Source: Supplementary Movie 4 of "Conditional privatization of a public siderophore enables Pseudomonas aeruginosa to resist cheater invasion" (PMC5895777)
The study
Pyoverdine is a fluorescent molecule that P. aeruginosa secretes to scavenge iron. The authors image single bacteria under stress (violet light or antibiotics) and test how the cells handle pyoverdine and whether it matters for survival.

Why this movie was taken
It belongs to a set comparing strains under the same stress. This one appears to show the ΔpvdA mutant, which cannot make pyoverdine, with none added; the strain is inferred from the caption and text. Cells sit in a flow cell with minimal medium and, by the matching figure, receive 405 nm light at 3.00 mW cm⁻² for 5 h. Bright field is grey. Green should be H2DCFDA, a dye for reactive oxygen species (ROS), and red propidium iodide (PI), used to mark damaged cells; yellow is probably their overlap. The movie has no colour key. Single panel; clock 00:00:00 to 05:00:00 (h:min:s), 16 frames, so about 20 min apart if evenly spaced. Scale bar 2 µm according to the movie description.

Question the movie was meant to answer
In bacteria without pyoverdine, do the ROS and PI signals change during the illumination, and in how many cells?

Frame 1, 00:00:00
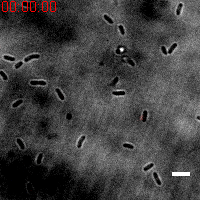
These are *Pseudomonas aeruginosa* cells, probably the ΔpvdA mutant. PvdA is the ornithine hydroxylase needed to build pyoverdine, so these cells cannot make their main siderophore, though pyochelin and other iron uptake routes should remain. In wild-type cells, secreted pyoverdine binds ferric iron and returns it through the outer-membrane receptor FpvA.

The stress here is violet light, which in microbes is thought to excite endogenous porphyrins (PMC6467927), and probably flavins, and so generate ROS. Catalases and superoxide dismutases normally hold ROS down; free iron can make the damage worse through Fenton chemistry. Inside the cell, esterases trap H2DCFDA, which fluoresces once oxidised. PI reaches nucleic acids inside a cell only when the envelope fails, but it also stains nucleic acids lying outside adherent cells (PMC6482146). The two dyes therefore separate oxidative load from loss of the barrier.

At the start the population looks largely intact: about two dozen short rods, mostly 1–2 µm long, lie singly or in pairs. Some pairs may be recently divided sisters. A round dark spot lacks the bright halo that outlines every rod, so it is more likely dirt than a cell. No cell shows ROS signal. The only clear PI signal is a faint patch on one rod's flank, not filling it, so it may be dye on released DNA or debris rather than a permeable cell. The baseline is thus essentially unstained.

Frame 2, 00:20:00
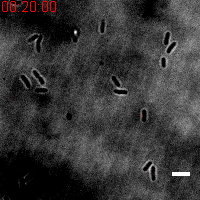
The cells are rearranging on the surface, with no clear sign yet of light damage. About 25 have become about 17 or 18: the rods in the lower middle have gone, while new small groups have formed higher up. The PI-marked rod and the lower pair have barely moved, so this is not stage drift. *P. aeruginosa* is known to crawl with type IV pili and to attach reversibly, so twitching, detachment and flow probably all contribute; 20 min gaps hide the individual paths. The missing cells are not evidence of death, but later stained fractions will describe only the cells that remain.

No cell has a clear ROS signal; faint specks inside one or two rods are at noise level. The PI patch still sits on the flank of the same rod without filling it, which supports material stuck outside an intact envelope. The ROS defences may be coping, or too little oxidised dye has accumulated.

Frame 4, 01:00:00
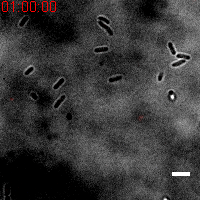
The bacteria are still redistributing over the surface an hour into the illumination, with no sign that ROS has outrun their defences. About 15 or 16 remain in view, none with ROS signal or filled by PI. Nearly all have changed place or neighbours; the lower pair has gone, and three rods now touch in a cluster at the right. If pili drive part of this, those cells still have ATP, though flow could also carry them. A few dark rods with one bright end are probably tilted and held by a pole.

The PI-marked rod shifted slightly, then left. The weak PI patch, barely detectable at 00:40, shows again where it had been, now with no cell beside it, so the stain belonged to surface material and not to a permeable cell. A fainter PI speck at the left also lies outside any cell.

At 00:40 one rod was pinched at midcell, so division had probably continued under the light, though its daughters cannot be traced.

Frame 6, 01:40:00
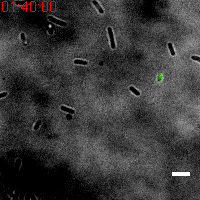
One bacterium has started to lose control of its oxidative balance while its neighbours have not. The short rod below the former cluster was unstained at 01:00, showed dim H2DCFDA signal, stronger toward one end, at 01:20, and is brightly filled by 01:40. It kept its place and orientation, so this is very probably one cell changing. Its PI channel shows only a faint copy of the H2DCFDA signal, about a quarter as strong, which looks like bleed-through; the envelope probably still excludes PI and retains the oxidised dye: ROS rises before any detectable loss of the barrier.

The rod just above it also stayed put yet remains dark, so the same stretch of light has not affected the two cells equally. The responder may have weaker catalase defences, more photosensitiser or more free iron. Alternatively, failing efflux pumps may let more dye accumulate.

That makes one ROS-positive cell among about 15, and none with PI. Most others still change places. The extracellular PI specks have faded, through bleaching or washing away.

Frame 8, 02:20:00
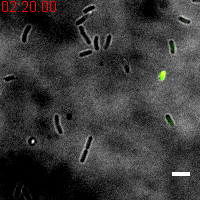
The first responder is now probably losing its envelope barrier, while oxidative stress is appearing in other cells. H2DCFDA signal in that rod strengthened by 02:00; by 02:20 it also shows probable PI overlap, strongest at one end. So PI appears 20–40 min after ROS filled the cell, consistent with oxidative damage to lipids and proteins opening the envelope. Bleed-through from the very bright ROS signal, now partly saturated, could contribute. The cell still retains much of its oxidised dye, so the breach may be recent or partial.

The rod just above has developed weak ROS signal, first visible at 02:00, so it was slower to respond rather than resistant. Two more rods on that side are dimly ROS-positive, making about four of 18, with one probably PI-positive. The newly gathered group remains dark; longer stay, local light dose or physiology could explain this. A deeply pinched pair among the dark cells suggests division continues.

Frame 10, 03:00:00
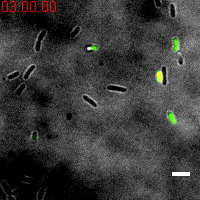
Oxidative stress is now building up cell by cell in the bacteria that stay put. Two right-hand rods that were dim at 02:20 brightened through 02:40 and are filled with ROS signal by 03:00. A tilted cell near the former group went from dim to bright in the last 20 min. Another cell, held at the lower left, is newly dim, while the dim rod at the upper right has left. This makes five ROS-positive cells of about 19.

PI overlap has spread through most of the first responder, consistent with a worsening envelope breach. The newer ROS-filled cells show only a weak PI-channel signal, about a quarter of their H2DCFDA signal, which probably is bleed-through. They are also less saturated than the first responder, so comparing them cannot exclude that its overlap is partly bleed-through too.

A dark rod newly beside the damaged cell remains unstained, so contact has not visibly spread damage. Longer light exposure may drive staining, or stress may stop movement. A midcell constriction in an upper-left dark rod suggests some cells are still dividing.

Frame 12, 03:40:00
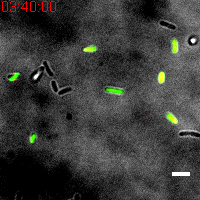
Probable envelope failure is now following oxidative stress in several bacteria, repeating the first responder's sequence. The two right-hand rods and the tilted cell, filled with ROS signal but free of PI at 03:00, show slight overlap at 03:20 and clear, uneven overlap by 03:40, again within about 20–40 min. Accumulating oxidative damage probably opens the barrier, although bleed-through from brightening H2DCFDA is still possible. Their retained oxidised dye argues against complete lysis.

ROS is also spreading to new cells: the long central rod went from dark to dim to bright without moving, the lower-left cell filled, and a far-left rod, probably the dark one there earlier, became bright within 20 min. That makes about seven ROS-positive cells of 16, four with probable PI.

The central rod was already in place while dark, so visible ROS need not precede settling. Dark rods keep changing places, including the one that left the damaged cell's side; movement may limit their light dose, or newcomers may simply replace them.

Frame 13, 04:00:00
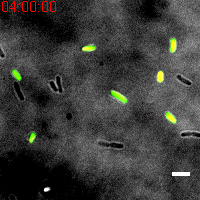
Envelope damage is now probably catching up with oxidative stress, with no net gain in ROS-positive cells. The central rod, filled with ROS signal but essentially free of PI at 03:40, now shows weak overlap along its length, and overlap in the lower-left cell has become clearer. Overlap also strengthens in the upper-right and lower-right rods, as expected if PI keeps entering and binding nucleic acids. About seven of 16 bacteria are ROS-positive, perhaps six with PI, though bleed-through from saturated H2DCFDA signal could exaggerate the weakest cases.

The central rod has also pivoted and shifted, while the far-left ROS-positive cell, if it is the same one, has turned sharply; its PI-channel signal is only a trace, no more than bleed-through could give. Visible oxidative stress therefore does not necessarily fix a cell in place, which weakens the idea that stress stops movement. Pili or loosened attachment under flow could explain both.

Dark rods still come and go. A newly arrived, pinched one is probably dividing, but its unstained state says little about tolerance because its light history is unknown.

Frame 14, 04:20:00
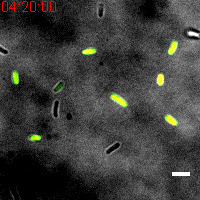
Probable envelope failure has now reached every brightly oxidised bacterium. The central rod's weak PI overlap at 04:00 now fills nearly its whole length except one pole, and the far-left cell, which showed only a trace before, has a first visible overlap about an hour after it brightened at 03:20, though bleed-through could explain so weak a signal. PI is probably still entering and binding nucleic acids, while the retained oxidised dye still argues against lysis.

One short rod is newly dim with ROS signal. By size and place it is probably the shorter of the former dark pair, so oxidative failure is still recruiting cells. That makes eight ROS-positive of about 13, seven with probable PI; departing dark rods also inflate this fraction.

The lower-left and upper-right cells turned despite PI overlap, probably passively on loosened attachments, since leaky cells are unlikely to power pili. Most stained cells also share a shift of about 0.3 µm in one direction, which is drift of the sample and not movement of the cells.

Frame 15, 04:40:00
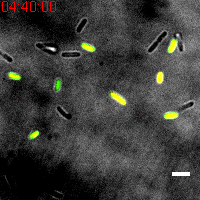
The youngest oxidised cell is repeating the established sequence: the short rod that was dim at 04:20 is now filled with ROS signal but shows no PI beyond the usual faint bleed-through, so its defences are probably failing before its barrier does. In the far-left cell, the first faint PI overlap has become a clear core along the rod. Bleed-through could give such a core, but PI has also risen relative to H2DCFDA at the cell's unsaturated edges, which makes some real dye entry more likely. The other six keep both signals, so none has visibly lysed or recovered.

No new cell is clearly ROS-positive; one newly arrived rod has only noise-level specks. The count stays at eight, seven with probable PI, but arriving dark rods raise the total to about 17, so the stained fraction falls through exchange rather than rescue. One long arrival is pinched at midcell, probably dividing.

Several PI-positive cells have pivoted almost in place, consistent with passive turning on a remaining attachment. The lower dark rod has swung onto the fixed speck, so its bulbous end is probably overlap, not swelling.

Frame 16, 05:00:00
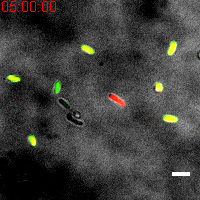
The central rod has passed into a later stage of damage. It loses nearly all its ROS signal within 20 min but keeps PI along its length, about an hour after PI first appeared. Oxidised dye has probably leaked out through a widened breach, while DNA and RNA remain to hold PI. Bleaching alone is unlikely, since equally lit neighbours stay bright. PI with almost no H2DCFDA signal also shows that bleed-through cannot explain PI in this rod. Its outline is preserved, so the wall has not visibly burst; in *P. fluorescens* too, 405 nm light causes PI uptake without obvious lysis (PMC8005082).

The first responder now looks rounder and shorter, with PI alone at one edge, and has moved about 1 µm, more than the others; it has probably tipped toward end-on, though partial dye loss is possible. The youngest oxidised cell still excludes PI.

Seven cells are clearly ROS-positive and seven PI-positive among about 11 or 12; one further rod is faintly oxidised, as dim as earlier cells were at their onset. Most dark rods have left, so this high stained fraction is not a death rate. Over 5 h eight cells became filled with ROS signal, and seven of these then probably became permeable; a ninth was dim when it left view around 02:20–02:40, and the faint rod would be a tenth.

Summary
These bacteria, probably ΔpvdA cells without pyoverdine, appear to fail one at a time under violet light: oxidative load builds first, then the envelope probably leaks. Absorbed light probably drives ROS production by porphyrins and flavins, until catalases and other defences no longer keep up in a given cell. For over an hour the resident cells stay dark while others crawl, detach or arrive. At 01:20 one short rod becomes dimly ROS-positive; by 01:40 H2DCFDA signal fills it, and by 02:20 it probably takes up PI. Its neighbours follow: five ROS-positive cells by 03:00, about seven by 03:40, eight by 04:20. PI overlap usually appears 20–40 min after bright ROS signal, later in the far-left cell (about an hour). At 05:00 the central rod has lost nearly all its oxidised dye but keeps PI, suggesting a wider breach with nucleic acids still inside. No stained cell that stayed in view visibly recovered or burst, and pinched dark rods suggest that division continued.

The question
Yes, both signals change. No cell is clearly ROS- or PI-filled at 00:00 (the early PI patch was surface material). One is ROS-positive at 01:40, five at 03:00 with one probably PI-positive, and eight at 04:20 with seven probably PI-positive. At 05:00, of about 11 or 12 cells, six carry both signals, one only ROS and one essentially only PI; another is faintly oxidised. The movie answers clearly that ROS staining rises and in how many visible cells, but only partly what fraction of the population is affected, because dark cells exchange. PI counts are less sure: every ROS-filled cell shows about a fifth as much signal in the PI channel, and H2DCFDA saturates, so bleed-through alone could produce much of the overlap and even its delay. PI is secure in the central rod, well supported in the first responder, and cannot be separated from bleed-through in the upper-right rod. This movie alone cannot attribute the change to light or to missing pyoverdine. In the companion wild-type movie, with the same 5 h clock, only one cell becomes ROS-bright and shows no clear PI among about 17 at 05:00, and with added pyoverdine only one small stained cell appears, after 04:00. That supports a protective role for pyoverdine, if light and display settings match; an unlit panel is still missing.

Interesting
1. Failure looks delayed and then fast. Most cells go from dark to bright within 20–40 min (the upper-right rod takes about 80), but at times spread over hours, which could mean a threshold where defences or dye efflux collapse. Moderately sure of the pattern, unsure of the cause. Test with one-minute imaging, a catalase or efflux reporter, and an already oxidised control dye.

2. The central rod loses H2DCFDA signal between 04:40 and 05:00, about an hour after PI first appeared. The envelope may first admit PI, then release small molecules freely. Loss of signal is clear, but it is one cell here; quenching is possible. In a companion fast wild-type movie, one ROS-bright cell also goes dark within about 20 s while its neighbours stay bright, so sudden dye loss is not peculiar to this rod. Test with separate channels, a cytosolic fluorescent protein and a membrane-potential dye.

3. Stained cells mostly stay and pivot, while dark cells come and go. Damage may disable pili or detachment, or only long residents may receive enough light. The association is fairly sure, its direction is not. Test by tracking each cell's light dose, comparing a pilA mutant, and stopping flow.

